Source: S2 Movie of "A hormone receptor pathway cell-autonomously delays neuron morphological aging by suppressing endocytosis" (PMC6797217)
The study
The authors use the PVD sensory neuron of living C. elegans, which grows an ordered, branched dendritic arbor (1° to 4° branches), to study how dendrite growth is controlled during normal reproductive development and in the dauer diapause. One protein they examine is TIAM-1, a putative Rac GEF and scaffold for actin regulators.

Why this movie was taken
It is part of a live-imaging comparison of dendrite growth in wild-type (S1 Movie), tiam-1(o) loss-of-function mutant (this movie) and TIAM-1(dhph)-overexpressing animals (S3 Movie). Two tiam-1(o) animals lie side by side, immobilized in levamisole, in reproductive development at the stage when 2° and 3° PVD branches form in the wild type. PVD is labelled with a membrane marker, most likely myristoylated GFP (inferred from the strain list); the display is inverted, so signal is dark. Each frame is a maximum projection of a confocal stack, one every 3 min for 3 h. Orientation is stated only for S1 Movie (ventral down, anterior left). No scale given.

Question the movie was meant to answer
How do PVD dendrite branches behave over time (initiation, extension, retraction) in animals lacking TIAM-1?

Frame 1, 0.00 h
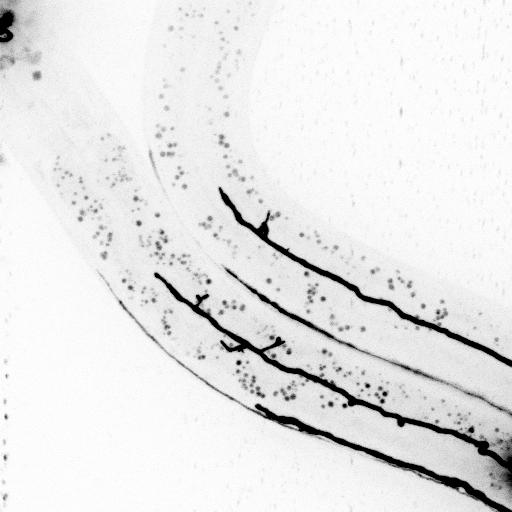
PVD is a touch- and cold-sensing neuron that spreads its dendrite beneath the epidermis. A 1° dendrite runs lengthwise along the body, and 2° branches leave it toward the dorsal and ventral sides, then turn to form 3° branches that later bear 4° branches. In earlier work, epidermal SAX-7 and MNR-1, with muscle-derived LECT-2, guide this growth through the dendritic receptor DMA-1. DMA-1 and its partner HPO-30 link to TIAM-1 and the WAVE complex, which promote actin assembly in growing branches. These animals lack TIAM-1, so the movie asks which step suffers: starting a branch, extending it, or keeping it.

Both animals have built a robust 1° dendrite, so TIAM-1 is not needed to lay down this main process, although other tiam-1 null mutants end up with shorter 1° dendrites than wild type (PMC9612824). Side branches are sparse and short. One neuron carries three, two of them forked or swollen at the tip and one bent, plus a few small bumps along the shaft. Its neighbour has one thin protrusion on a broad base and a tiny stub. Initiation is therefore possible, but one frame cannot show whether these branches are growing or retracting. The processes along each animal's edge are probably PVD axons and other fibres in the ventral cord, and the scattered dots are probably autofluorescent gut granules.

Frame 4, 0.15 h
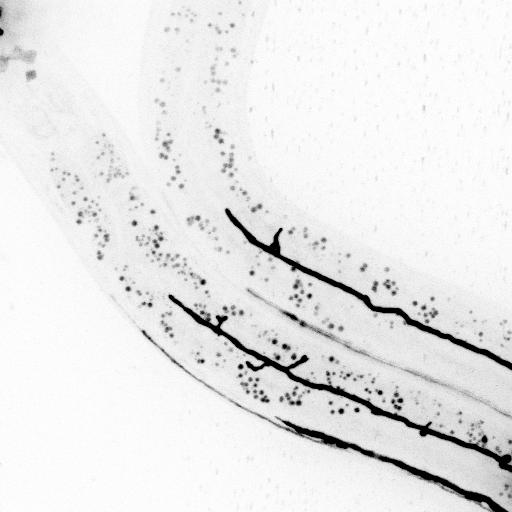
Without TIAM-1, PVD still starts new protrusions within minutes, but the new ones do not last. On the neuron with three side branches, a thin process shoots out opposite one of the shaft bumps by 0.05 h, is already shorter by 0.10 h and is now a stub. Its neighbour loses the tiny stub seen at the start, and a small spike at a bend in its 1° dendrite is visible only at 0.05 h.

The established branches persist with little net growth. The swollen-tipped one loses its fine terminal extension, leaving a blunt knob, while the forked, bent and broad-based branches remain. Another route to actin assembly probably suffices to push out membrane, with TIAM-1 needed to sustain or stabilise it. That remains a guess, since wild-type branches may also retract often.

The cord process fades as the animals shift, probably by leaving the imaged depth rather than degenerating.

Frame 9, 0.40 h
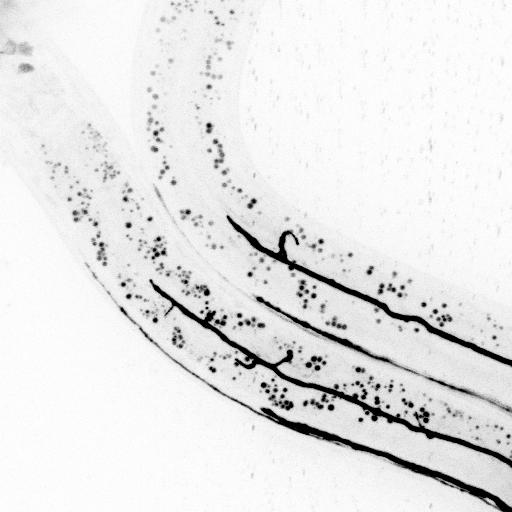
Without TIAM-1, PVD can still extend and turn a branch, but it does not hold the gain. The neighbour's broad-based branch lengthens within about 10 min, arching over and sending a fine tip back along the body by 0.30 h. The tip is still out at 0.35 h and has shortened to a hook by 0.40 h. The lengthwise turn resembles the start of a 3° branch, so the epidermal cue may still be read, although an unguided curl would look similar.

The other neuron meanwhile advances the end of its 1° dendrite: the stretch beyond the forked branch is now about a third longer than at the start, while the spacing between older branches is unchanged. Side branches on it gain less. A thin process emerges near the dendrite end by 0.25 h, reaches its greatest length around 0.30–0.35 h, then shortens. The forked branch shrinks, puts out a side arm at 0.30 h, and ends as a stub. Older branches are therefore less static than my last note implied, though the bent and knobbed ones persist.

Protrusive actin probably assembles without TIAM-1 but is poorly sustained or anchored in side branches. The cord process is distinct again, supporting a change in depth rather than degeneration.

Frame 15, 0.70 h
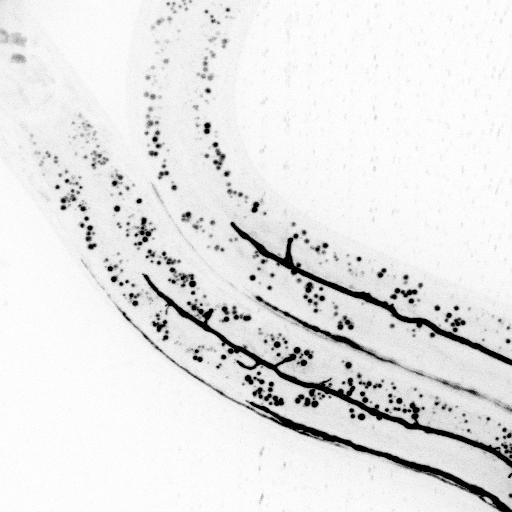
Without TIAM-1, PVD fails to keep the lengthwise turn that might have become a 3° branch. The neighbour's hook shortens through 0.45 h, is only a bent tip by 0.50 h, and is gone by about 0.60 h, leaving an upright stem on its broad base. Loss therefore starts at the tip and spares the 2°-like stem. Probably the distal actin is not maintained or coupled to DMA-1 well enough to hold the turn, while the stem has other support; the movie shows neither molecule.

The other neuron keeps initiating along its whole visible length. Far from the dendrite end, a long, thin process shoots out at 0.60 h, among the longest so far, and is already much shorter at 0.65 h. A shorter process beside a shaft bump, present since 0.40 h, lasts about 15 min before dwindling among gut granules. The thin process near the dendrite end extends again by 0.65 h, then is almost gone at 0.70 h. The formerly forked branch rebuilds a blunt knob from its stub, and a fine new spike appears on the shaft beyond the once-knobbed branch at 0.65–0.70 h. The bent and once-knobbed branches persist with changing tips but little net growth. Repeated starts at old sites suggest that a branch point can outlast its protrusion.

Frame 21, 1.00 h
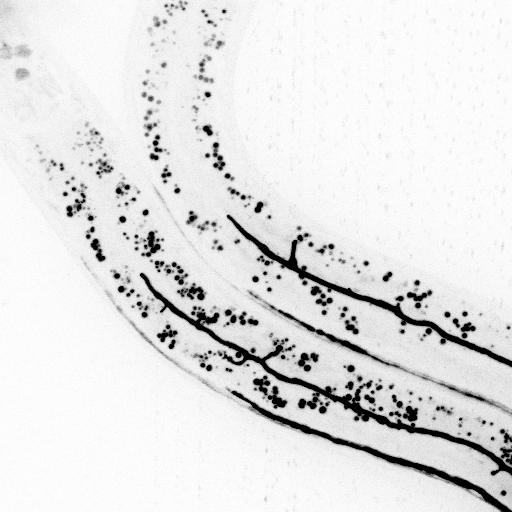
Without TIAM-1, PVD keeps cycling side protrusions out and back at a few sites, while its 1° dendrite goes on lengthening. In the neighbour, the stretch between the stem and the dendrite end is now about a quarter longer than at the start, with most of that gain in these 18 min. On the other neuron, the stretch beyond the rebuilt knob has grown by about half since the start. Growth of the main process thus holds where side-branch growth does not.

The fine spike beyond the once-knobbed branch lengthens by 0.75 h, shortens by 0.80 h and is no longer distinct by 0.85 h. The thin process near the dendrite end also peaks around 0.75 h, then shrinks to a short stub. The bent branch remodels most at its tip, which reaches farther along the body and splits finely by 0.90 h, but is a simpler hook again by 1.00 h. Its curved base endures: a lengthwise turn can be held, while the distal additions are lost. The neighbour's upright stem barely changes and does not regrow its turn.

Probably TIAM-1-independent actin still drives tip exploration, but too few side extensions are stabilised. The rebuilt knob becomes hard to separate from gut granules by 1.00 h, so its loss is uncertain.

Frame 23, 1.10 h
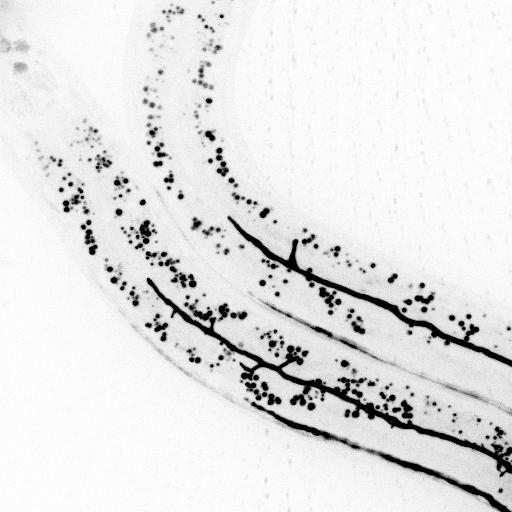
Without TIAM-1, PVD keeps a few branch sites active, but over these 6 min it gains almost no lasting arbor. The neuron with more side branches pushes out a short new spike beyond its once-knobbed branch by 1.05 h. Gut granules crowd that spot by 1.10 h, so its retraction is uncertain. Farther along the same 1° dendrite, a small side process becomes a fine, forked tuft, showing that tips can still split within minutes.

The bent branch changes from a smooth hook to an angular one but keeps its short lengthwise turn. The stub near the dendrite end and the neighbour's upright stem barely change.

As the gut granules slide past, the rebuilt knob shows clearly again at 1.10 h, so the doubt in my last note was probably masking rather than loss. Short stems thus seem more durable than their tips. Membrane-cortex attachment or microtubules might support them, though neither is labelled here.

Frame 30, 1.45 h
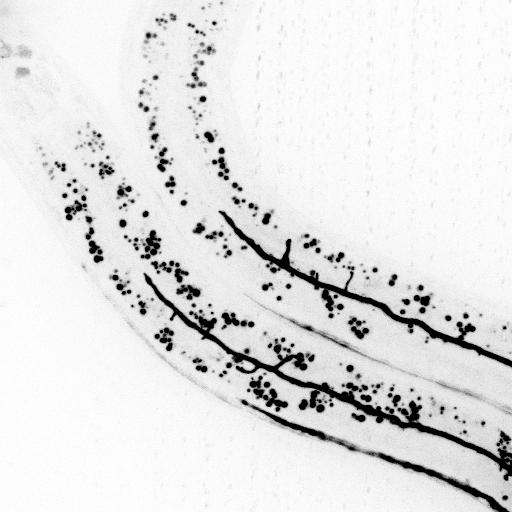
Without TIAM-1, the quieter neighbour now starts a burst of new protrusions, so its earlier inactivity did not reflect an inability to initiate. Two fine processes appear beyond the upright stem by 1.15 h: the curved one is gone by 1.20 h, and the straight one is only a short spike by 1.30 h. Another spike forms on the stem's other side by 1.30 h and is lost by 1.40 h. A thin process then grows beyond the stem by 1.35 h and shrinks to a nub by 1.45 h, while one farther along lengthens from 1.40 h into the longest of the set. A spike stood near that spot at 1.20 h, perhaps marking a reused site.

The thick stem barely changes. On the other neuron, a short process emerges opposite the rebuilt knob by 1.20 h and fluctuates without growing, while the bent branch keeps its hook.

Local actin bursts probably push these thin processes out, but few mature into stems. Whether the newest will last is open.

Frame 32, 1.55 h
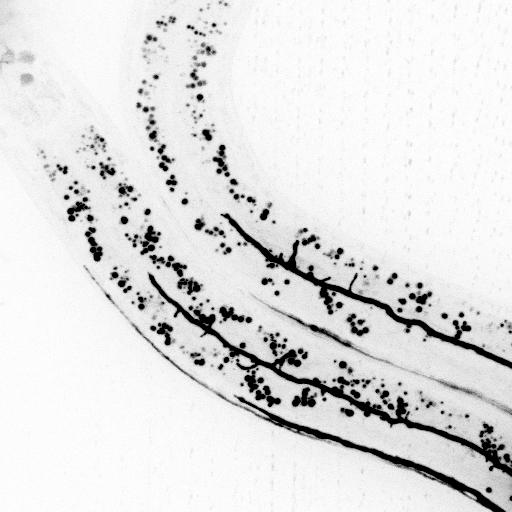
Without TIAM-1, PVD keeps its newest long protrusion through these 6 min but does not build on it. In the neighbour, this process loses its curled tip and becomes straighter and slightly shorter, so it has outlasted many earlier spikes without yet becoming a stable branch. A fresh spike rises beside the thick stem, toward the dendrite end, by 1.50 h and is already a stub at 1.55 h. The nub between the stem and the long process nearly disappears, then sends out a short, slanted process by 1.55 h. This supports reuse of local sites, perhaps because actin-nucleating machinery stays there after a protrusion collapses.

On the other neuron, the short process opposite the rebuilt knob extends again, while the bent branch holds its hook. Far from its dendrite end, a small bump at 1.50 h becomes two short processes by 1.55 h, one on each side of the shaft. Initiation thus remains active in both cells, with little net arbor gained.

The cord now resolves into a thick process and a finer one alongside it, most likely through a change in depth rather than new axon growth.

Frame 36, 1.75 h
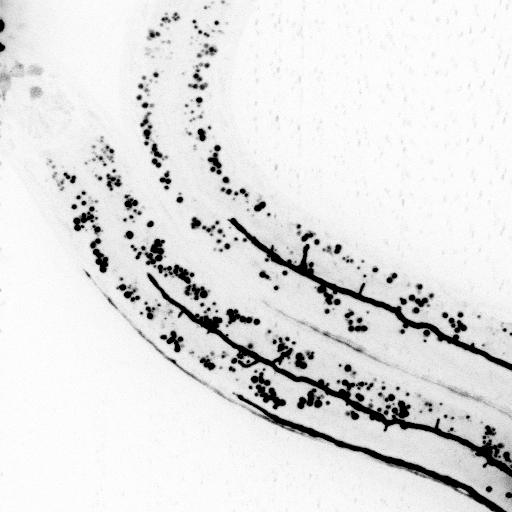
Without TIAM-1, PVD finally gives up most of the neighbour's longest new protrusion, which answers whether it would last. This process stays out through 1.70 h with a fluctuating length, then is a short, straight spike at 1.75 h. It has survived about 20 min, so persistence varies, but surviving longer did not turn it into a growing branch. The slanted process beside it is gone by 1.60 h. A fine spike rises between the thick stem and the dendrite end by 1.70 h and is already shorter at 1.75 h, while the stem holds.

On the other neuron, the process opposite the knob remains until 1.70 h and is barely detectable at 1.75 h. Farther along, one of the two processes that arose at 1.55 h does better: it stays out in every frame and lengthens away from the shaft, while its partner across the shaft shrinks. A new upright spike also appears still farther along by 1.75 h. The bent branch and the stub near the dendrite end persist.

Most starts are thus matched by losses, with one process so far gaining. Probably actin pushes tips out faster than adhesion or other support can secure most of them.

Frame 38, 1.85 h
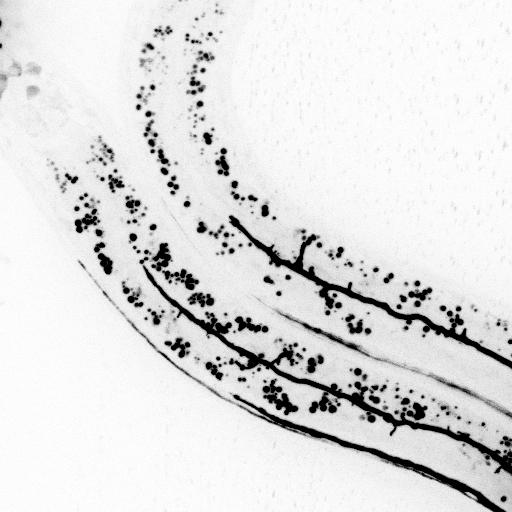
Without TIAM-1, PVD continues to lose its thin protrusions soon after making them. The remnant of the neighbour's longest protrusion, still a short, straight spike at 1.75 h, shortens through 1.80 h to a stub at 1.85 h. On the other neuron, the upright spike that had just appeared farther along the shaft thins by 1.80 h and is almost gone by 1.85 h. The short process on the opposite side instead lengthens and curves, so neighbouring sites on one dendrite advance and withdraw independently. This suggests local control of actin rather than a neuron-wide retraction.

Farther along the neighbour's 1° dendrite, a tiny new spike rises by 1.85 h. Its thick stem seems to lengthen slightly and lean at the tip, perhaps trying again for the lost turn, but gut granules touch the tip and make this uncertain. The bent branch keeps its lengthwise hook, although a granule now obscures its base, and the stub near the dendrite end persists. Turnover remains brisk, with little net arbor gained.

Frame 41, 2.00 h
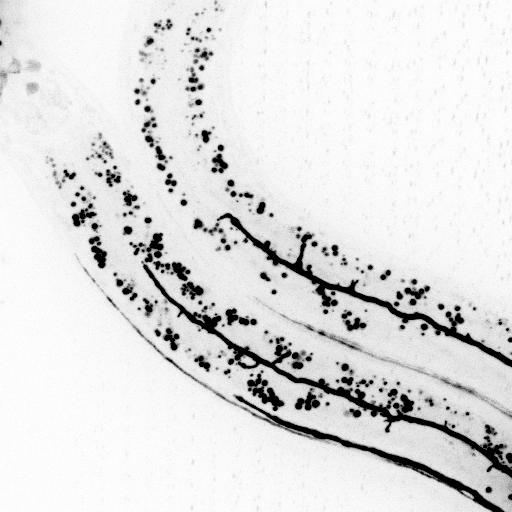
Without TIAM-1, PVD can still protrude from the end of its 1° dendrite as well as from its sides. The neighbour's blunt dendrite end sends out a thin, curved process by 1.90 h, which is longer by 2.00 h. The 1° dendrite behind it has already lengthened by nearly half beyond the thick stem since the start, so this could be its next step or just another exploratory protrusion; its survival will help tell which.

The stub left by the neighbour's former longest protrusion shrinks further by 1.95 h, then re-extends with a small forked tip at 2.00 h, again favouring reuse of a local site. The tiny spike farther along has dwindled to a nub. On the other neuron, the process that has stood out since 1.55 h develops a forked tip, so a new side branch can last for nearly half an hour and elaborate. The bent branch keeps a compact hook whose base is clear again.

The thick stem now stands upright, so the lean I noted was either brief or granule overlap. Probably TIAM-1-independent actin still supports extension and tip splitting, while few additions become durable stems.

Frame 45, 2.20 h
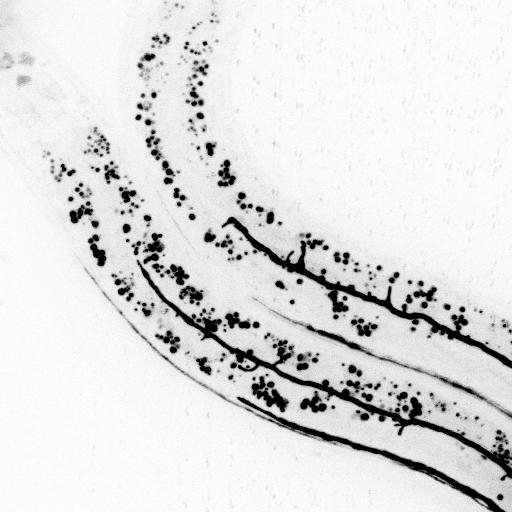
Without TIAM-1, PVD keeps trading old protrusions for new ones, in both cases within minutes. In the neighbour, the forked stub that re-extended at 2.00 h becomes two separate spikes by 2.05 h, but both shorten by 2.15 h and are only nubs now. As they withdraw, an upright spike grows from a different site farther along the 1° dendrite, barely a bump at 2.15 h and one of the longest side processes at 2.20 h. A curved process also springs up beside the thick stem, toward the dendrite end, within the last 3 min, close to where a spike failed around 1.50 h.

The dendrite-end process stays short and loses some length, which favours exploration over renewed 1° outgrowth. On the other neuron, the stub near the dendrite end almost disappears, while the bent branch and the forked process remain.

Probably actin is nucleated in brief local bursts, with the stem bases more stable than the spikes around them.

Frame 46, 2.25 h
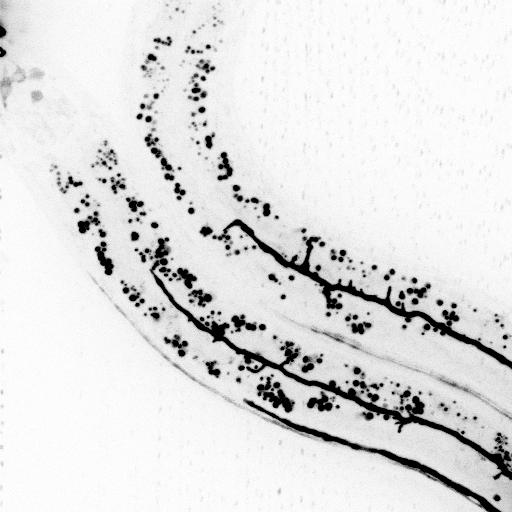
Without TIAM-1, PVD again withdraws a new protrusion within 3 min, but not every one. In the neighbour, the curved process that had just sprung up beside the thick stem is already a stub, whereas the upright spike farther along the 1° dendrite, new at 2.20 h, keeps its length. Between them, a pair of short spikes and a small bump now stand where the earlier pair had shrunk to nubs, which again favours local reuse of initiation sites.

The neighbour's dendrite-end process lengthens modestly after its recent loss, so its back-and-forth still looks more like exploration than steady 1° outgrowth. The thick stem persists, with granules masking its tip. On the other neuron, the bent branch and the forked process hold with little net change.

Nearby sites thus advance and withdraw independently, probably because short-lived actin assembly at each site is rarely converted into lasting support. The cord's renewed fading is probably a depth change.

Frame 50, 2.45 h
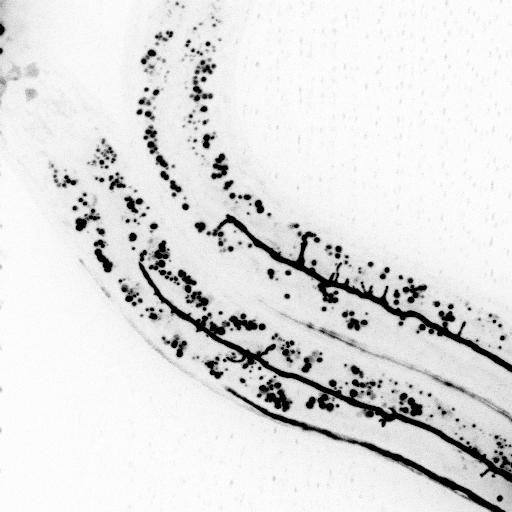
Without TIAM-1, PVD can crowd several protrusions onto one short stretch of 1° dendrite, but they still do not grow into an ordered arbor. In the neighbour, the row of short spikes beyond the thick stem becomes denser and longer by 2.35 h, with some spikes slanted or splayed into V shapes. At the stem-side end of the row, one spike shoots up by 2.40 h and is already thinner and shorter at 2.45 h. A new spike also rises much farther along within the last 3 min.

The upright spike noted at 2.20 h is still out about 15 min later with little net growth, so retraction is not always immediate. The stub beside the thick stem is almost absorbed, while the stem holds.

On the other neuron, the forked process shortens into a compact tuft, and the bent branch persists.

The clustering suggests a local patch of shared actin nucleators or receptors, perhaps DMA-1, but neither is labelled. Initiation clearly continues, while conversion into stable branches remains rare.

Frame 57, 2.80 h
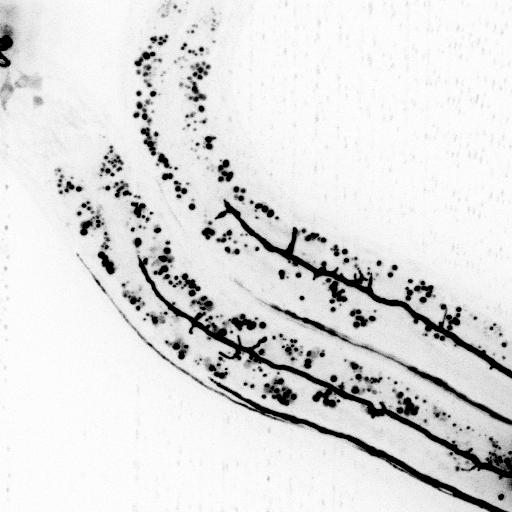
Without TIAM-1, PVD still loses most new protrusions but turns and holds one. In the neighbour, the spike that had just risen far along the 1° dendrite lengthens through 2.60 h, then collapses to a short hook by 2.65 h and is gone by 2.75 h. A fine process seen among gut granules at 2.80 h rises from a different point, closer to the stem. Within the row of spikes, the one at the stem-side end shrinks, while fine, splayed tips gather beside the long-lived upright spike by 2.70 h and form a compact tuft by 2.80 h. That upright spike has now lasted over 35 min with little net growth, so long survival alone does not make a growing branch. The thick stem holds, and the dendrite-end process shortens to a blunt fork, again favouring exploration.

On the other neuron, a short process far from the dendrite end, near the edge of the imaged field, extends and turns lengthwise by 2.65 h and keeps this turn at 2.80 h. It resembles the start of a 3° branch, although it remains short. A process opposite the rebuilt knob re-extends and curves by 2.70 h. A fine process rises across from the bent branch by 2.50 h and is a short spike at 2.80 h, while the forked tuft becomes more compact.

Probably local actin assembly supports splitting, extension and some turning but is poorly coupled to guidance or adhesion.

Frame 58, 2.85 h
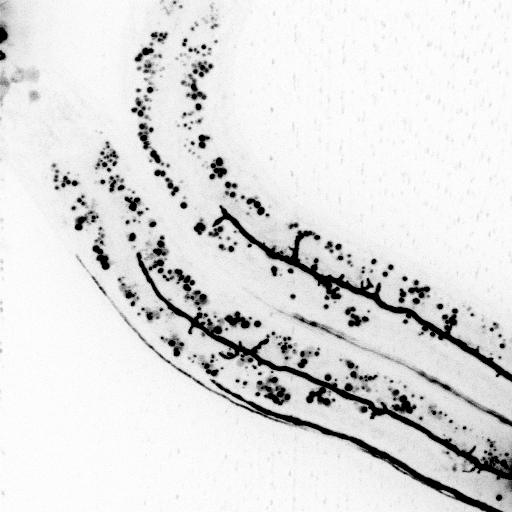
Without TIAM-1, PVD still opens new initiation sites near the end of the movie. In the neighbour, several very short spikes appear within 3 min on the previously smooth 1° dendrite between the thick stem and the dendrite end, with another on the flank of the stem itself. Their close spacing favours a local patch of actin nucleation, though drifting granules may account for some of them.

The splayed tuft farther along shortens, as does the long-lived upright spike beside it, while a small spike nearer the stem becomes slightly more prominent. At the dendrite end, one arm of the blunt fork draws out into a point. On the other neuron, a stubby upright process lengthens within 3 min near the branch that turned lengthwise, on the opposite flank of the shaft, and that turn is kept. The spike across from the bent branch shortens, but the bent and knobbed branches hold.

The neighbour's stem now seems to turn lengthwise, as if restarting a 3° branch. Its tip may bend slightly, but most of the apparent arm matches gut granules that slid against it, so regrowth is unproven.

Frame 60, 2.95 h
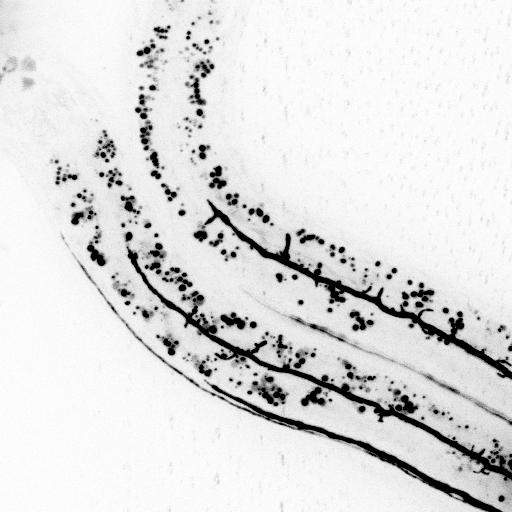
Without TIAM-1, PVD ends the recording as it began: still starting many protrusions and holding only some. In the neighbour, the very short spikes between the thick stem and the dendrite end have mostly gone by 2.90 h. The stem then stands upright and clear of the granules, so the lengthwise turn suspected at 2.85 h was largely overlap, not a regrown 3° branch.

The splayed tuft thins to a couple of spikes, while the upright spike beside it is still out after about 45 min. Farther along the 1° dendrite, a short spike at 2.90 h grows into a long, curved process by 2.95 h, and near the edge of the imaged field new processes appear on both flanks. One arm of the dendrite-end fork lengthens and sharpens, again typical of exploration. On the other neuron, the bent and knobbed branches hold, as do the lengthwise turn and the upright process opposite it.

Over nearly 3 h, a few starts have lasted, including the once-forked process that arose at 1.55 h and survives as a compact tuft, but they remain short. Initiation, extension and some persistence thus do not strictly require TIAM-1; turning a survivor into a long branch probably does, perhaps through its actin-scaffolding role. Comparison with the wild type is needed to show how far this turnover is abnormal.

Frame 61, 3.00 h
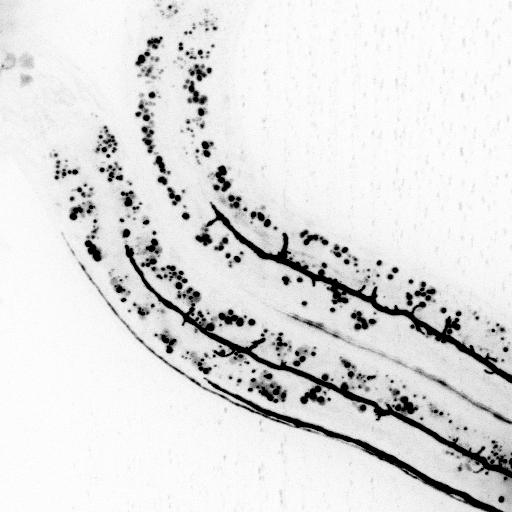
Without TIAM-1, PVD ends the movie with modest change over these last 3 min. In the neighbour, the curved process that grew out by 2.95 h is still out, but it has too little time left to show whether it would last. The new processes near the edge of the field also remain, as do the splayed spikes, the upright spike and the stem, which has no lengthwise turn. The dendrite-end fork keeps both arms without clear extension. On the other neuron, the bent branch, the knobbed branch, the compact tuft and the branch that turned lengthwise at 2.65 h all hold.

Across 3 h, both cells repeatedly started, extended and even split protrusions, and both lengthened the 1° dendrite, by about 45% beyond the stem in the neighbour and more than 80% beyond the rebuilt knob in the other neuron. Yet no ordered row of 2° and 3° branches formed, and the few new side processes that lasted stayed short. The main shortfall is thus in converting exploration into lasting, long side branches. TIAM-1 probably helps couple guidance receptors to sustained actin assembly, but actin is not labelled here, and only the wild-type movie can show which rates really differ.

